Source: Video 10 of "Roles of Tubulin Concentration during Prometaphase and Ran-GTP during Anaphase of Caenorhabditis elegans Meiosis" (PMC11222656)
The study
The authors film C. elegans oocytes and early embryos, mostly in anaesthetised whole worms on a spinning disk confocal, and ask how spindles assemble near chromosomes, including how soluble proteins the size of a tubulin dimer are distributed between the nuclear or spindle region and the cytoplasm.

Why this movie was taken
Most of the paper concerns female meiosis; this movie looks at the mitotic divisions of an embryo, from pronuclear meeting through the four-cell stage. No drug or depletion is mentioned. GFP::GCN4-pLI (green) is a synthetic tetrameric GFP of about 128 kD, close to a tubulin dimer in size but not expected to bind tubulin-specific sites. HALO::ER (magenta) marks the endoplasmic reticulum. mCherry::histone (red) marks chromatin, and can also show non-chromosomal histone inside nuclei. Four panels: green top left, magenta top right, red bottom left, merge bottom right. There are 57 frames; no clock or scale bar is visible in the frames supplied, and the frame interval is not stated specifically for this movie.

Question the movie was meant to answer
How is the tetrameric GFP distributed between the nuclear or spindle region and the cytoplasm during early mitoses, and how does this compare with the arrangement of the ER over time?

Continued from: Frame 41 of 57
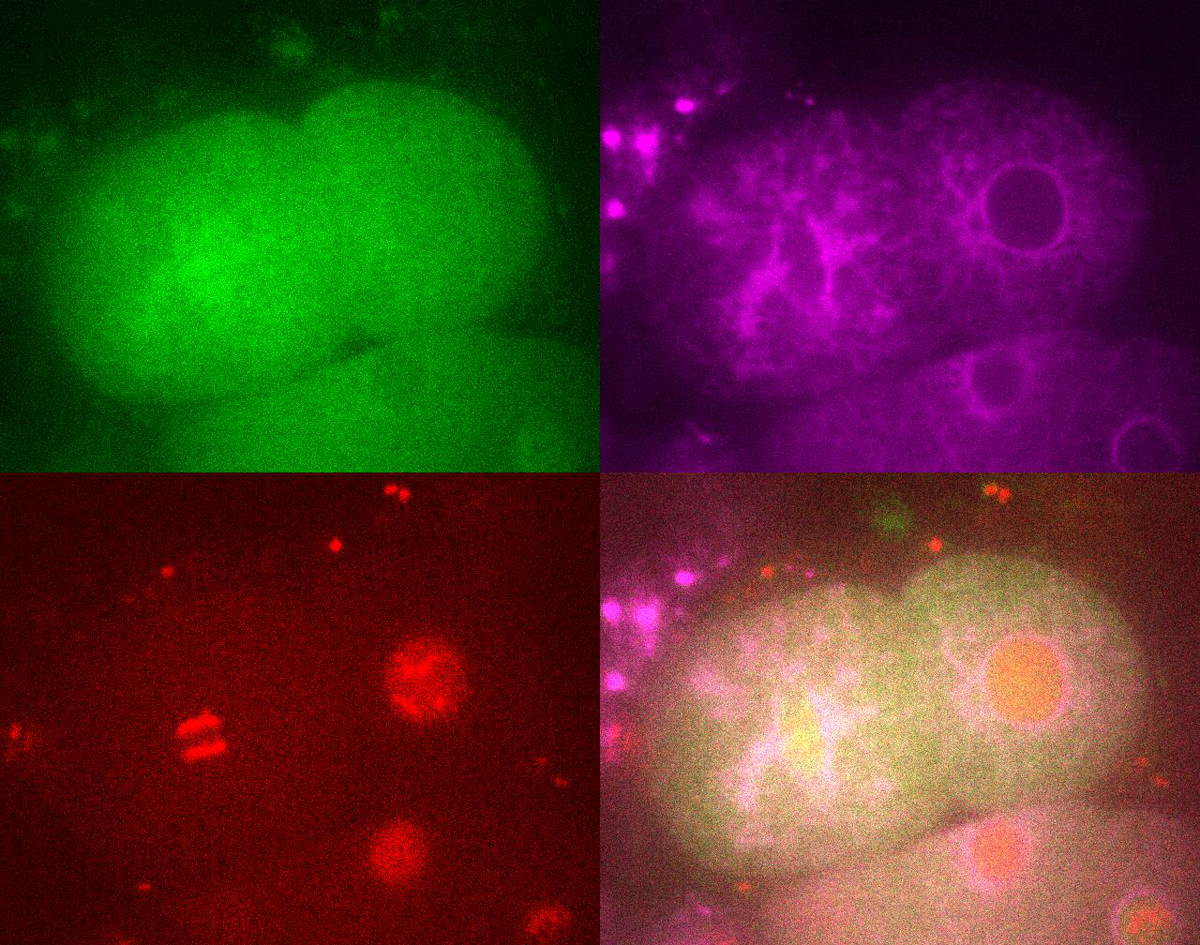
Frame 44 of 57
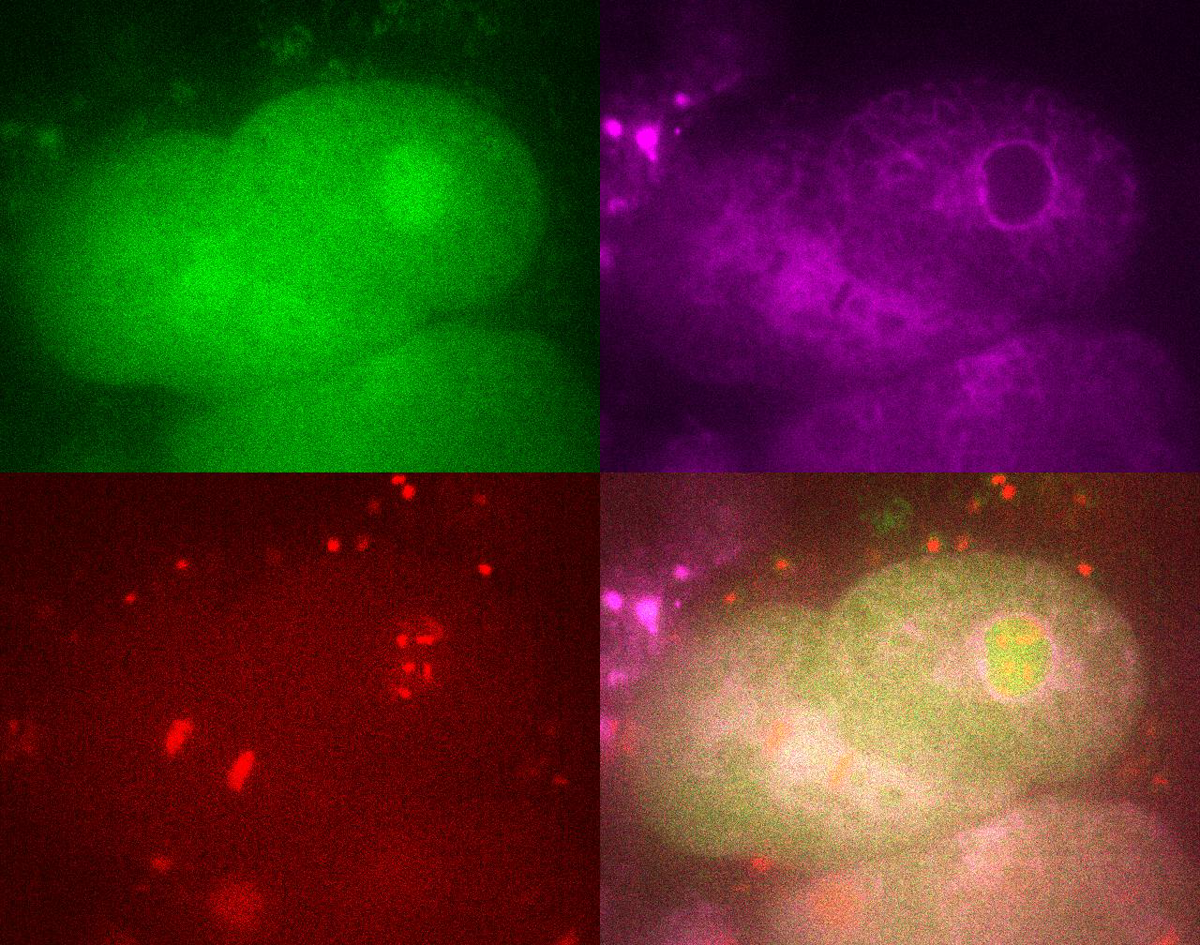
P1 now opens its nuclear barrier fully while AB completes chromosome separation. P1's chromosomes resolve into discrete bodies near the nuclear edge as the diffuse histone pool drops abruptly. GFP::GCN4-pLI rises above cytoplasmic levels in the same step, then more strongly, to about 25% enrichment. HALO::ER still forms a nearly continuous ring, so P1 too shows enrichment without membrane clearance. The ring narrows and flattens at opposite sides where ER gathers, probably at centrosomes set to place P1's spindle along the long axis.

AB's spindle swings obliquely as its chromosome sets separate, and the AB cell reaches further beneath P1. In normal embryos, anaphase elongation inside the confining eggshell skews AB this way, leading to the rhomboid four-cell arrangement. ER fills the space between the sets, leaving a thin ER-poor slit that matches one chromatin bar and suggests membranes closing around it. AB's GFP enrichment fades to a diffuse glow that is strongest between the sets, although ER is now dense there, again showing that the last of the enrichment outlives the visibly ER-poor space.

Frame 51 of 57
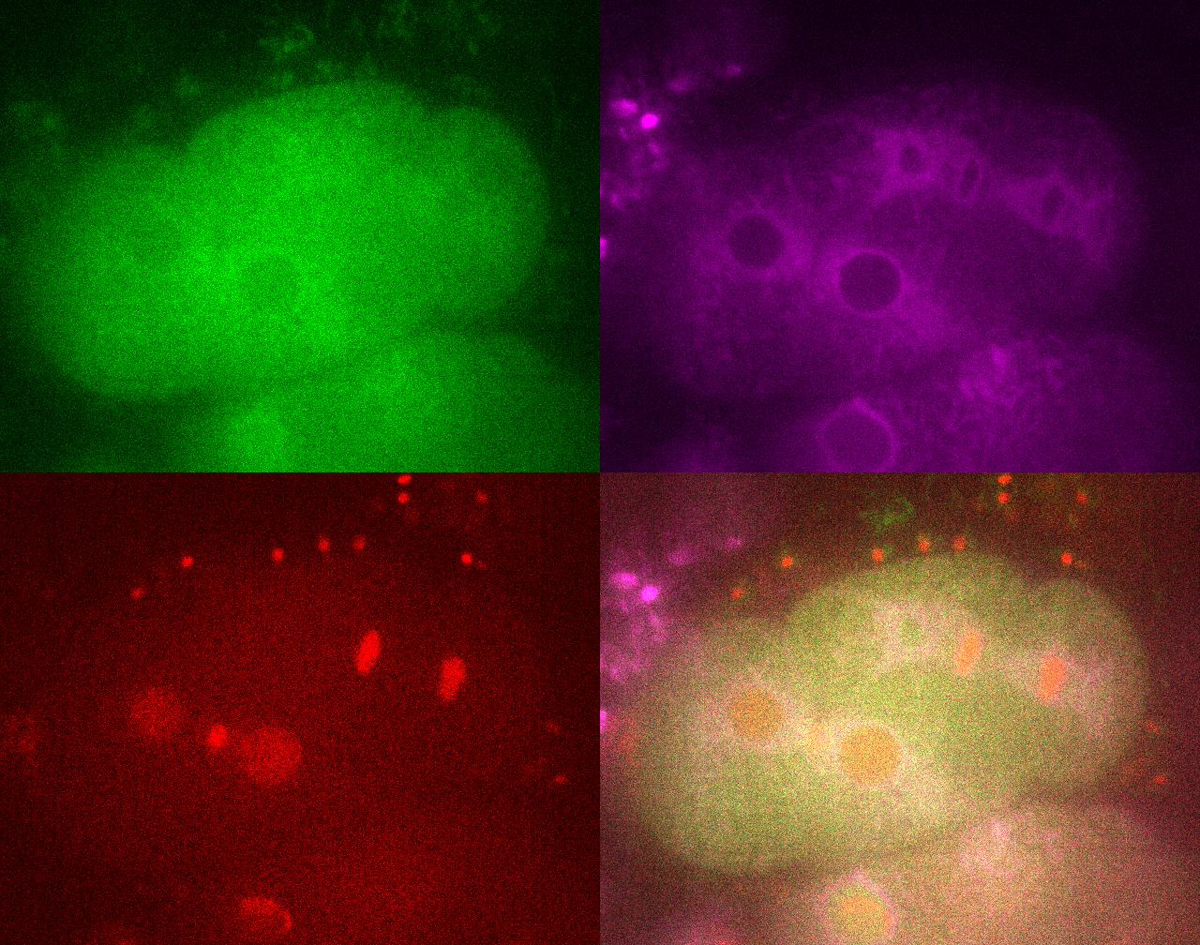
P1 completes prometaphase, metaphase and anaphase while AB's daughter nuclei rebuild, so the tetramer leaves one mitotic space as it is shut out of two new nuclei. P1's scattered chromosomes align rapidly into a plate across the long axis, then split. GFP::GCN4-pLI stays enriched through metaphase within the ER-bounded space, but fades once the sets separate and the ER walls draw into a narrow sleeve. By the end ER hugs each still-compact set, and a furrow starts to set apart a small posterior cell, the expected P2, from EMS.

AB's chromatin bars decondense into round, histone-filled nuclei with sealed ER rims. GFP exclusion appears early in this swelling and then sharpens, more promptly than after the first division, suggesting quick barrier restoration. The compact histone dot between them is probably a polar body.

In the neighbouring embryo, a nucleus gains GFP enrichment as its histone gathers to one side within a persisting ER rim, independently repeating enrichment before membrane clearance.

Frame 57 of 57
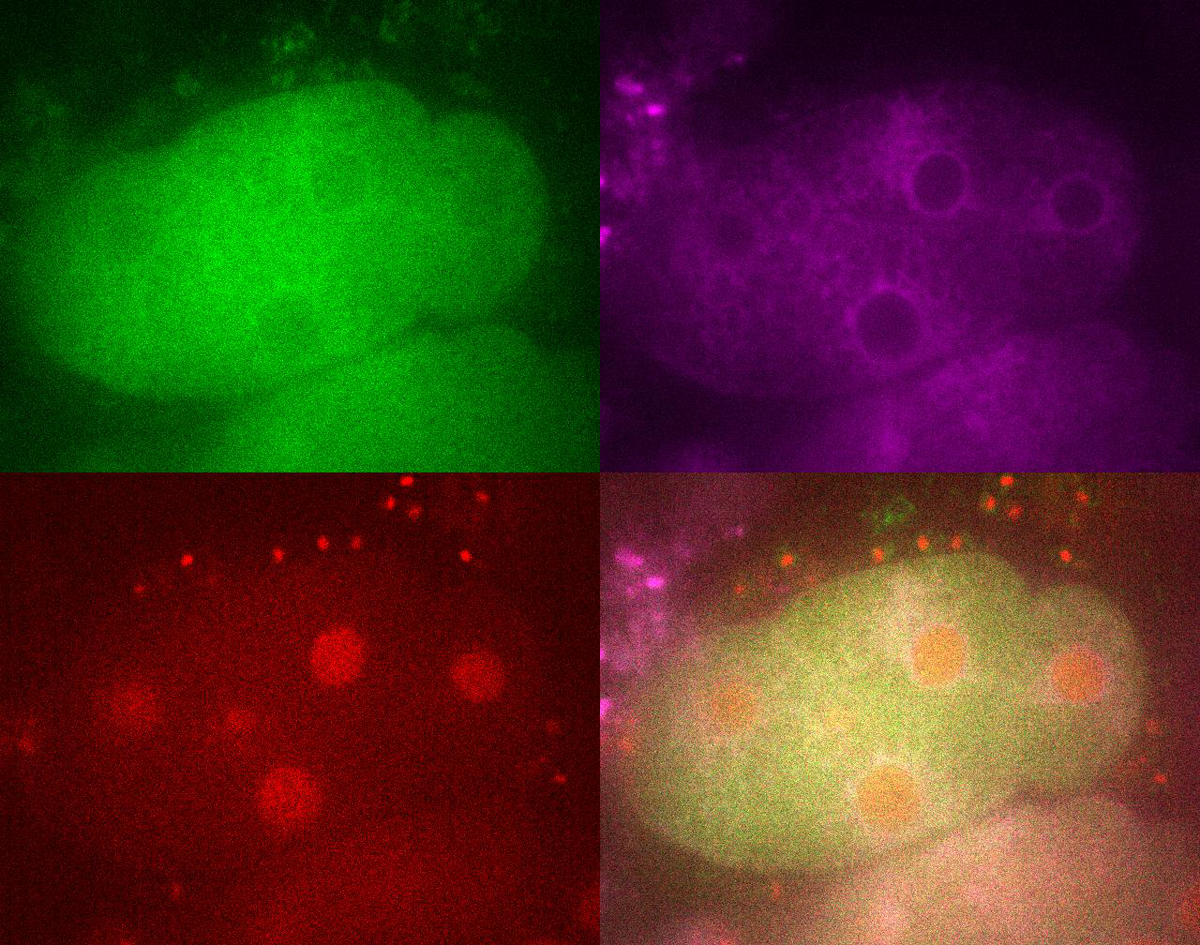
The embryo reaches the four-cell stage as the nuclei of EMS and P2 rebuild and the GFP::GCN4-pLI cycle closes again. Their histone bars first thicken into ovals, then round up and become diffuse, while HALO::ER opens from tight slits into continuous circular rims. Chromatin is therefore decondensing inside resealed nuclei, probably swelling by import. GFP shows no rebound enrichment. Exclusion becomes visible in both nuclei as they round up, to a similar depth of roughly 7 to 9% below the local cytoplasm, and P2, if anything, shows it slightly before EMS. The two sisters thus restore the barrier at nearly the same time despite their unequal sizes.

The EMS nucleus moves away from P2 toward the dense ER at its old spindle pole, whose ER-poor centre closes, again consistent with centrosome-linked centring and aster disassembly. The AB daughter nuclei also separate. The one opposite EMS, probably ABp, still clearly excludes GFP. So does its sister, probably ABa, even though its histone and ER rim dim as it leaves best focus.

Across these divisions, enrichment begins in an open, ER-bounded space and exclusion follows resealing. This supports barrier state and available volume as the likely controls, without ruling out weak binding.

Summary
Each division alternates between sealed nuclei, which keep the large GFP tetramer out, and a permeable, ER-bounded space in which it accumulates. The frame interval is not given, so times are frame numbers. At frame 1, two intact pronuclei exclude GFP::GCN4-pLI. By frame 6 they have met, centred and rotated; the presumed maternal pronucleus still excludes GFP while the paternal one nears equality, and both are enriched by frame 8. At frame 13, GFP is enriched around separating chromosomes, with ER flanking the spindle and ringing its poles. By frame 20, ER has closed around both chromatin sets, enrichment is lost, faint exclusion is returning and an unequal cleavage is under way. By frame 27, growing AB and P1 nuclei clearly exclude GFP.

AB then enters mitosis first. At frame 34 its chromosomes are condensing and its ER has coarsened, but its nucleus still excludes GFP; the barrier opens over frames 35 to 37 and anaphase begins by frame 41. P1 follows, with GFP enriched in its still ER-ringed nucleus at frames 43 and 44. P1 completes anaphase by frame 51 while AB's daughters rebuild their nuclei. At frame 57, four interphase nuclei are present. Barrier permeability, chromosome condensation and ER remodelling thus cycle together, on a separate schedule in each cell.

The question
The tetramer is excluded from interphase and early prophase nuclei, passes through near equality, becomes enriched in the nuclear and spindle region, and falls back as the envelopes reform. Exclusion shows at frames 1, 27, 34 and 57, and enrichment at frames 8, 13, 41 and 44, peaking at roughly 20 to 25% above the nearby cytoplasm in AB and P1. In AB and P1, near equality is reached while diffuse histone is still inside, and enrichment comes as that histone drops. Frame 44 is most telling: GFP is enriched in P1 inside a nearly continuous ER ring, so ER clearance is not required. The movie answers the distribution and ER comparison clearly, although out-of-focus cytoplasm makes the measured contrasts minimum values. It answers the cause only partly. Organelle exclusion within the ER boundary fits entry and metaphase, but in anaphase a weak GFP excess lingers between the chromosome sets where ER is densest. Weak binding remains possible and pore state is unlabelled.

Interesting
1. At frames 12 to 14, the ER-poor centres of the spindle poles hold less GFP than the region around the chromosomes. The anterior pole shows no local excess, and the posterior pole only a slight one at frames 13 and 14. Dense pericentriolar material may leave less free volume, or ER exclusion alone may not set the level. Confidence is low, because the poles are small. Measuring differently sized inert probes with a centrosome marker would test this.

2. Exclusion deepens somewhat sooner in AB's daughters (about 8 to 10% within five to six frames of chromosome separation) than after the first division (about 4 to 9% at the same point). EMS and P2 regain it nearly together. Barrier repair or nuclear growth may vary between divisions. Confidence is low, given blur, changing focus and unstated frame spacing. Timed 3D imaging with a nucleoporin marker and an import reporter would separate these.

3. Rebuilt AB and EMS nuclei move toward dense ER at their old spindle poles, which then loosens (frames 27 and 57). Centrosome-linked pulling probably recentres them, although ER could also contribute. Confidence in the movement is moderate, but in the cause low. Labelling centrosomes and microtubules, then acutely inhibiting dynein after anaphase, would test this.

